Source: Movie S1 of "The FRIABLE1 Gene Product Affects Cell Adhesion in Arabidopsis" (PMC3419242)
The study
The authors study FRB1, a gene they came to through a visual screen of T-DNA insertion seedlings. It encodes a plant-specific protein with a domain of unknown function (DUF246). They examine mutant seedlings, where the gene is expressed, where the protein sits in the cell, and cell wall composition.

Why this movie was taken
It is part of the work on where the protein is inside living cells. Transgenic Arabidopsis (Columbia background) express GFP fused to the N-terminus of FRB1 from a constitutive promoter. Hypocotyl cells of dark-grown (etiolated) seedlings are filmed by confocal microscopy, with no drug mentioned for this movie; companion movies use inhibitors. There is a single panel in greyscale; the bright signal is presumably GFP-FRB1 fluorescence. According to the methods, images were taken every 3 s, 40 in total (about 2 min), and played at 10 frames per second. No clock is printed. Scale bar (white, lower right) 10 µm.

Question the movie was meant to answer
How is GFP-FRB1 signal distributed in untreated hypocotyl cells, and how does it behave over time?

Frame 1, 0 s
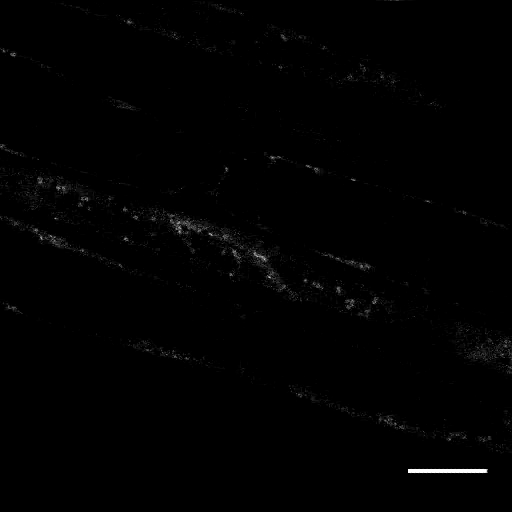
These are elongated hypocotyl cells of a dark-grown seedling, which lengthen greatly as they push the shoot toward light. In such cells a large central vacuole typically presses the cytoplasm into a thin layer against the wall, joined by strands that cross the vacuole. Organelles in that layer are normally carried by myosins along actin bundles, and Golgi stacks in particular travel in a stop-and-go fashion while they make wall polysaccharides and glycosylate proteins. The movie asks which compartment holds GFP-FRB1, and whether that compartment moves when no drug is present.

At the start, GFP-FRB1 sits in discrete bodies roughly 1 µm or less across, scattered along one cell's cytoplasm, together with a fainter diffuse or unresolved signal. Both are concentrated in a band that probably is a thick cytoplasmic strand or a cortical layer grazed by the optical section. Neighbouring cells show thin, interrupted lines of signal along their edges, as expected of cytoplasm squeezed beside the wall, and the dark interiors are probably vacuole. The size and scatter of the bodies suit Golgi stacks, but endosomes or other small organelles could look similar, and constitutive expression could add to the haze. A single frame cannot show movement.

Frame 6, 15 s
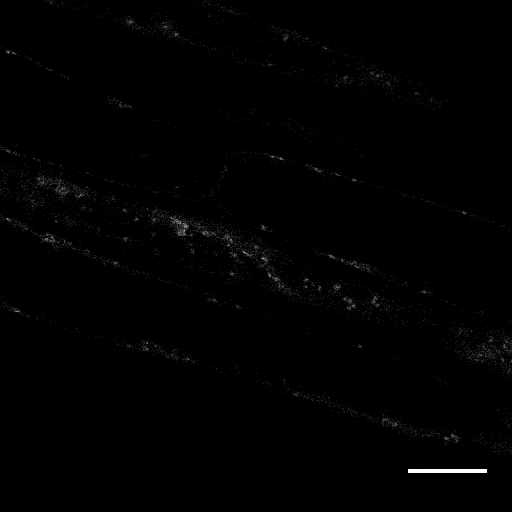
The cell is moving some GFP-FRB1 bodies while holding others nearly still. Alongside the strand, a group of bodies keeps its arrangement for the whole 15 s, shifting by about half a micrometre or less. Within the strand, bodies regroup from one 3 s image to the next: the bright streak at its bend gives way to separate bodies and that stretch loses about a third of its signal, while a cluster becomes more compact near the upper end. A new body beside the strand, on the cell's upper margin, brightens in place from 6 to 15 s, and others appear in a neighbouring cell.

This mix suits stop-and-go carriage, with myosins probably pulling organelles along actin bundles in the strand while others pause in quieter cortex. In tobacco-relative leaves, Golgi and other organelles average 0.6–1.5 µm/s [PMC4591342], so a fast run would cover 2–4 µm between images and could be missed. The body that brightens without shifting is more likely entering the focal plane than running in. Endosomes move similarly, so motion alone does not identify the compartment. The faint haze stays in the same regions.

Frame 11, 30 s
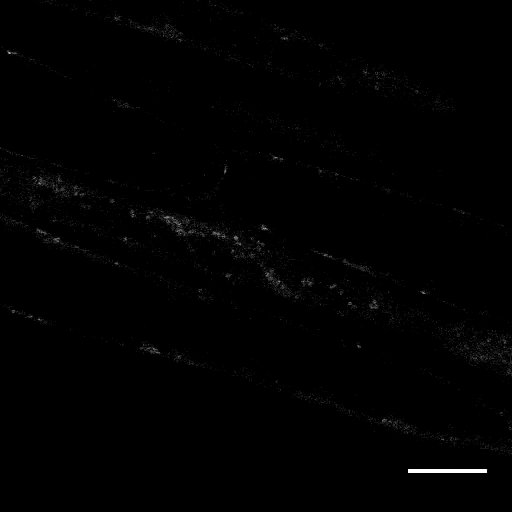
The cell disperses one group of GFP-FRB1 bodies while other bodies keep their places, so the organelles are not all drifting together with bulk cytoplasm. The compact cluster in the upper strand holds at 18 s, loosens by 21 s and by 24 s has become a looser trail several micrometres long, lying along the strand. That fits bodies leaving one by one, probably pulled by myosin along actin, though movement out of the optical section could contribute. The strand's bend also keeps emptying, losing a further 40% or so of its signal between 15 and 30 s, although the strand's course can still be traced.

The body just beside the strand stays within about half a micrometre throughout. In the side group, some bodies hold position while others regroup, so its arrangement now loosens. At a neighbouring cell's end wall, where a body seen at 0 s had dimmed by 15 s, a bright body is present again by 24 s, within half a micrometre of the same site, and remains through 30 s. It may have come back into focus rather than arrived. Bodies along another cell's margin fade from view. Stop-and-go carriage remains a good reading, but Golgi identity still needs a marker.

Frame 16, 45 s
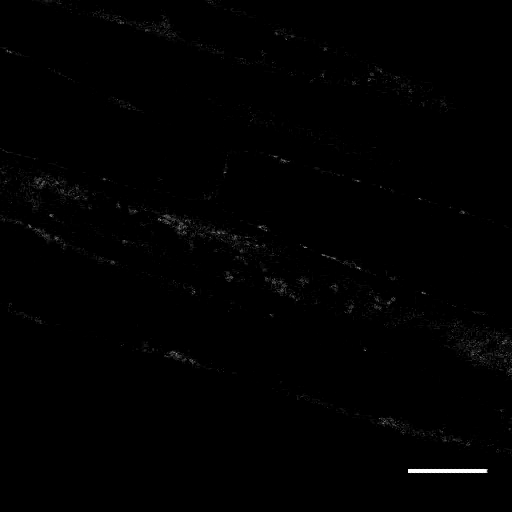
A neighbouring cell carries a group of GFP-FRB1 bodies steadily along its margin. The brightest patch advances about 3 µm in 15 s, roughly 0.2 µm/s, and it occupies intermediate positions in successive images, spreading along the wall by 36 s. By 42–45 s it closes on a body that has stood at the same place throughout, making a new cluster. Stepwise travel past standing bodies is hard to mimic by separate bodies dimming and brightening, and fits myosin pulling along a cortical actin bundle, though the motor is not seen. A smaller group at another margin moves about 1 µm the opposite way, so a single common drift cannot explain both; oppositely oriented actin bundles probably can.

In the main cell, the bend linking two parts of the strand, which has been losing signal since the start, is interrupted by 45 s, while bodies beside the strand, including the one held since the start, stay put. The organelles may have left that stretch, or the strand itself may have shifted out of focus. The paused body at the end wall dims in place, which need not mean departure.

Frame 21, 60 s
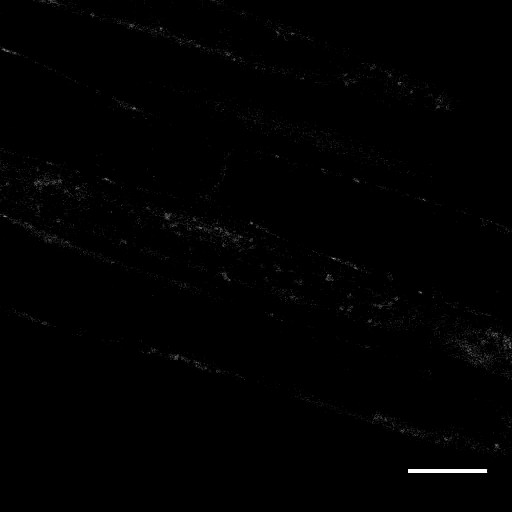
The main cell breaks up another concentration of GFP-FRB1 bodies and releases one that had paused. The dense cluster on the lower part of the strand loosens from 48 s and leaves only a sparse trail by 60 s, whereas the long-held body beside it shifts by about half a micrometre. The upper strand also thins. On the cell's upper margin, a body parked within about 0.3 µm from 12 to 42 s appears to move off about 1.5 µm along the wall by 57 s and stand there at 60 s, with a second body left near the old site at 51–54 s. That is the pause-then-step expected of organelles caught and released on actin, although paths inside the crowded strand cannot be followed and some bodies there may drop out of focus.

Another cell loses a bulging group at its margin over about 45–57 s, falling fastest between 45 and 48 s, and signal then lies thinly along the wall.

A neighbouring cell's broad, faint band, just detectable earlier, becomes two to three times brighter by 60 s, with few distinct bodies. This is probably thin cortical cytoplasm entering the section, and the haze could be cytosolic protein, ER or defocused organelles. A slight focus shift might therefore explain some losses elsewhere.

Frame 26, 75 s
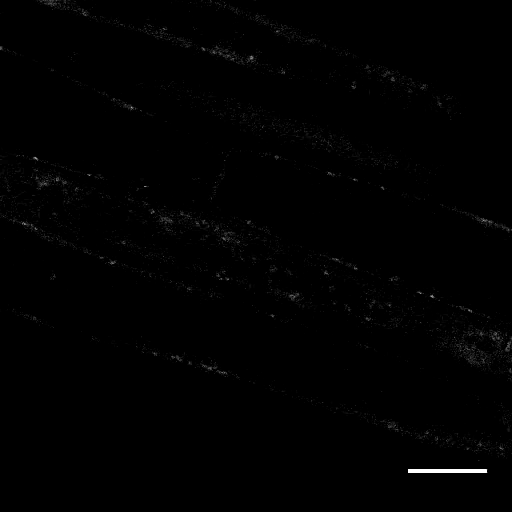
The cells are assembling new groups of GFP-FRB1 bodies as well as dispersing old ones. One neighbouring cell gains a bright patch along its margin from about 66 s, and it is extended and dense by 75 s. Another margin beside the main cell acquires extra bodies by 72 s. On the lower strand, where the cluster had thinned to a sparse trail, a compact group re-forms by about 66 s and is still there at 75 s. Bodies are probably arriving along actin and pausing, although in-place entry into focus could look the same.

On the main cell's upper margin, a body that stays put from 60 to 69 s is joined by a second about 2 µm along the wall at 72–75 s, and itself shifts by about half a micrometre the same way. A spot that flashes in one image about 5 µm away in the other direction is probably a passing body or noise, so it gives no evidence for a fast run.

The long-held bodies shift by less than a micrometre and some stay sharp, so complete loss of focus is unlikely. The neighbour's faint band, however, keeps brightening while the main strand thins, as a slow focus shift would also produce.

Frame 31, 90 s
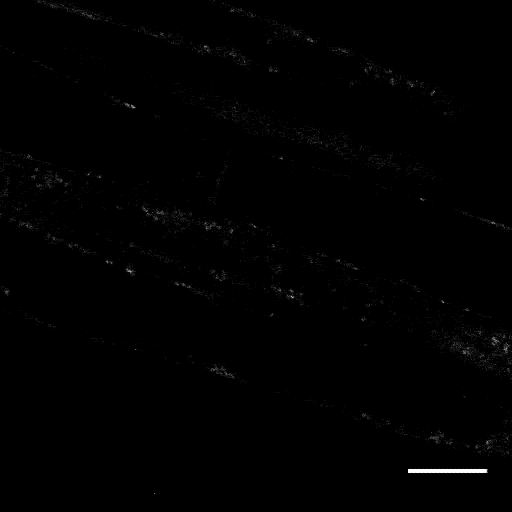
The cells gather GFP-FRB1 bodies at some sites and clear neighbouring stretches. Along one margin below the main cell, bodies spread over several micrometres give way by 87 s to a compact cluster about 3 µm long that persists at 90 s. Trailing bodies lie progressively closer to it in successive images from 75 to 84 s, so myosins probably carried at least some of them in, although departure or defocus of others would look similar. The main cell's lower margin gains a body that brightens almost in place from 84 to 87 s and is within about half a micrometre of that site at 90 s, as if paused there. A row of bodies along another cell's margin meanwhile fades.

The upper strand's two clusters shift by roughly 1 µm over the interval, while the re-formed lower cluster and the long-held body beside it barely move. Local capture and release therefore fit better than uniform streaming.

On the main cell's upper margin, the two bodies that separated by 75 s both stay in place through 87 s, a new pause about 1.5 µm apart.

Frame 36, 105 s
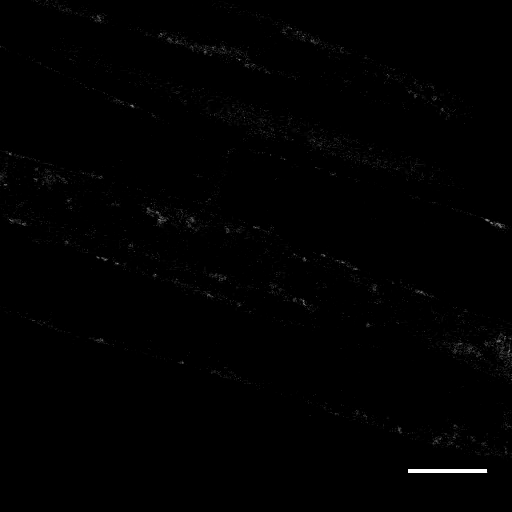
The main cell now carries at least two GFP-FRB1 bodies slowly along its lower margin, both in the same direction. The body paused at 90 s sets off and covers about 3.4 µm by 105 s, fastest at nearly 0.4 µm/s between 93 and 99 s and almost halted from 99 to 102 s. Another body, which starts about 7 µm behind it, covers about 4 µm, roughly 0.26 µm/s. Similar small steps in successive images make chance flickering of different bodies unlikely. This is slower than the 0.6–1.5 µm/s average of Golgi and other organelles in Nicotiana leaves [PMC4591342], but suits myosin-driven transport along a cortical actin bundle. The bodies beside the lower strand shift by only about a micrometre or less, so a shift of the whole sample cannot explain this travel.

The compact cluster on the margin below thins by 96 s, briefly condenses at 102 s and is diffuse by 105 s, so its gathering was temporary. A small body some 5 µm from it stays put from 99 to 105 s. Another cell's margin, which had thinned, refills into a denser stretch about 12 µm long from 99 s, while the neighbour's faint band brightens further without resolved bodies.

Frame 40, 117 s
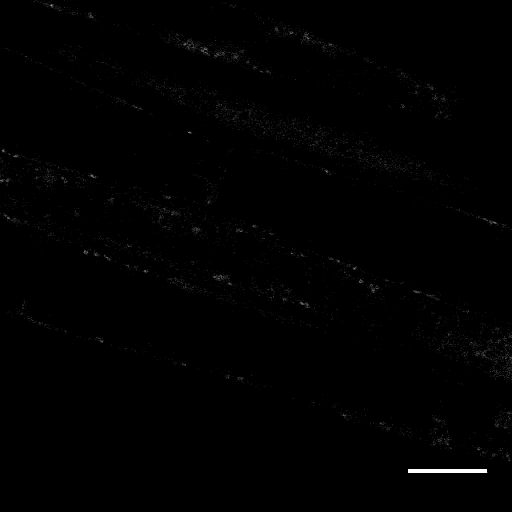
The main cell is still moving bodies past paused ones as the recording ends. Along its lower margin, the leading bodies of a row sit about 2 µm further along at 117 s, in the direction of the earlier slide, as if pausing and then stepping. The long-held group beside the lower strand shifts by half a micrometre or less and becomes brighter, so the sample is not moving as a whole and bodies may be gathering there. The upper strand's dense cluster becomes sparse by 117 s, while a loose group near the upper margin tightens into a few distinct bodies from 114 s. Myosin probably carries bodies away and others arrive, though defocus could contribute.

The neighbour's unresolved band goes on brightening. Over two minutes, GFP-FRB1 stays mainly in small bodies that repeatedly cluster, disperse and pause, but there is a net change: the main strand keeps only about a fifth of its signal, while the rest of the cells, the band apart, keep about three quarters. Bleaching alone cannot explain such uneven loss; organelles leaving or the strand slipping out of the section can. The motion suits Golgi stacks moving along actin, but endosomes remain possible; a Golgi marker would test the compartment, and actin or myosin inhibition the motor.

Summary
Etiolated hypocotyl cells carry GFP-FRB1 mainly in small bodies, under 1 µm across, within cytoplasm lining the wall and in a probable strand of the main cell. A fainter unresolved signal accompanies them. The strand empties throughout: its bend loses signal from the start and is interrupted by 45 s, two clusters loosen between 18 and 60 s, and about a fifth of the strand's signal is left at 117 s, against about three quarters elsewhere. Meanwhile bodies travel slowly along the cell margins. A group advances at about 0.2 µm/s from 30 to 45 s on the margin below, and at least two bodies slide 3–4 µm the opposite way along the main cell's lower margin from 90 to 105 s. Others stand still, and some then step on. Myosins probably pull these organelles along actin, as XI-K, XI-1 and XI-2 largely do for Arabidopsis Golgi stacks [PMC10656550]. Defocus could explain some losses and arrivals.

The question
The movie answers well for distribution and fairly well for behaviour. Discrete bodies plus haze in peripheral cytoplasm are present at 0 s and at 117 s. Along the margins, several bodies can be followed from image to image, moving at about 0.1–0.4 µm/s in opposite directions with pauses, so they are not drifting with the sample. Within the crowded strand they cannot be matched, and runs faster than about 1 µm/s would be missed at 3 s intervals. The arrangement of bodies keeps almost no resemblance to itself after 60 s (correlation about 0.07). In the companion movie with latrunculin B it is largely kept (about 0.59), and with oryzalin it is lost almost as here (about 0.15). Movement therefore appears to need actin but not intact microtubules, with the caution that each condition is one recording of different cells. Golgi stacks fit, and the related protein ESMD1 is Golgi-localized [PMC4958334], but without a marker endosomes are not excluded.

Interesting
First, pausing is local and can end. One body in the main cell stays within about 0.3 µm for 80 s, then signal is found about 1 µm further on; another on the upper margin is parked for half a minute and appears to step away by 57 s. The group beside the lower strand is less fixed than it looks, creeping and spreading by about 1.5 µm over the movie. The cell may tether stacks at ER exit sites or cortical microtubules; elsewhere in Arabidopsis, patches of Golgi membrane attach to cortical microtubules [PMC10656550]. I am confident of the pauses, not of the tether. Faster imaging with Golgi, ER and microtubule markers could test this.

Second, a neighbouring cell's faint band, barely detectable at first, brightens steadily to 117 s with few resolved bodies. It could be cytosolic or ER-held fusion protein in cortical cytoplasm, or defocused organelles. Very dim signal is cut to black in this display, so the band may have been there all along. A focus change is quite likely; z-stacks, an ER marker and native-promoter expression would help.

Third, the main strand's loss runs alongside the band's gain, as a slow focus shift would produce, yet some bodies in the main cell stay sharp. The cell may instead be remodelling the strand, or only its organelles may be leaving. I am sure of the signal loss, unsure of its cause. Imaging actin and a cytosolic marker in three dimensions would separate these.

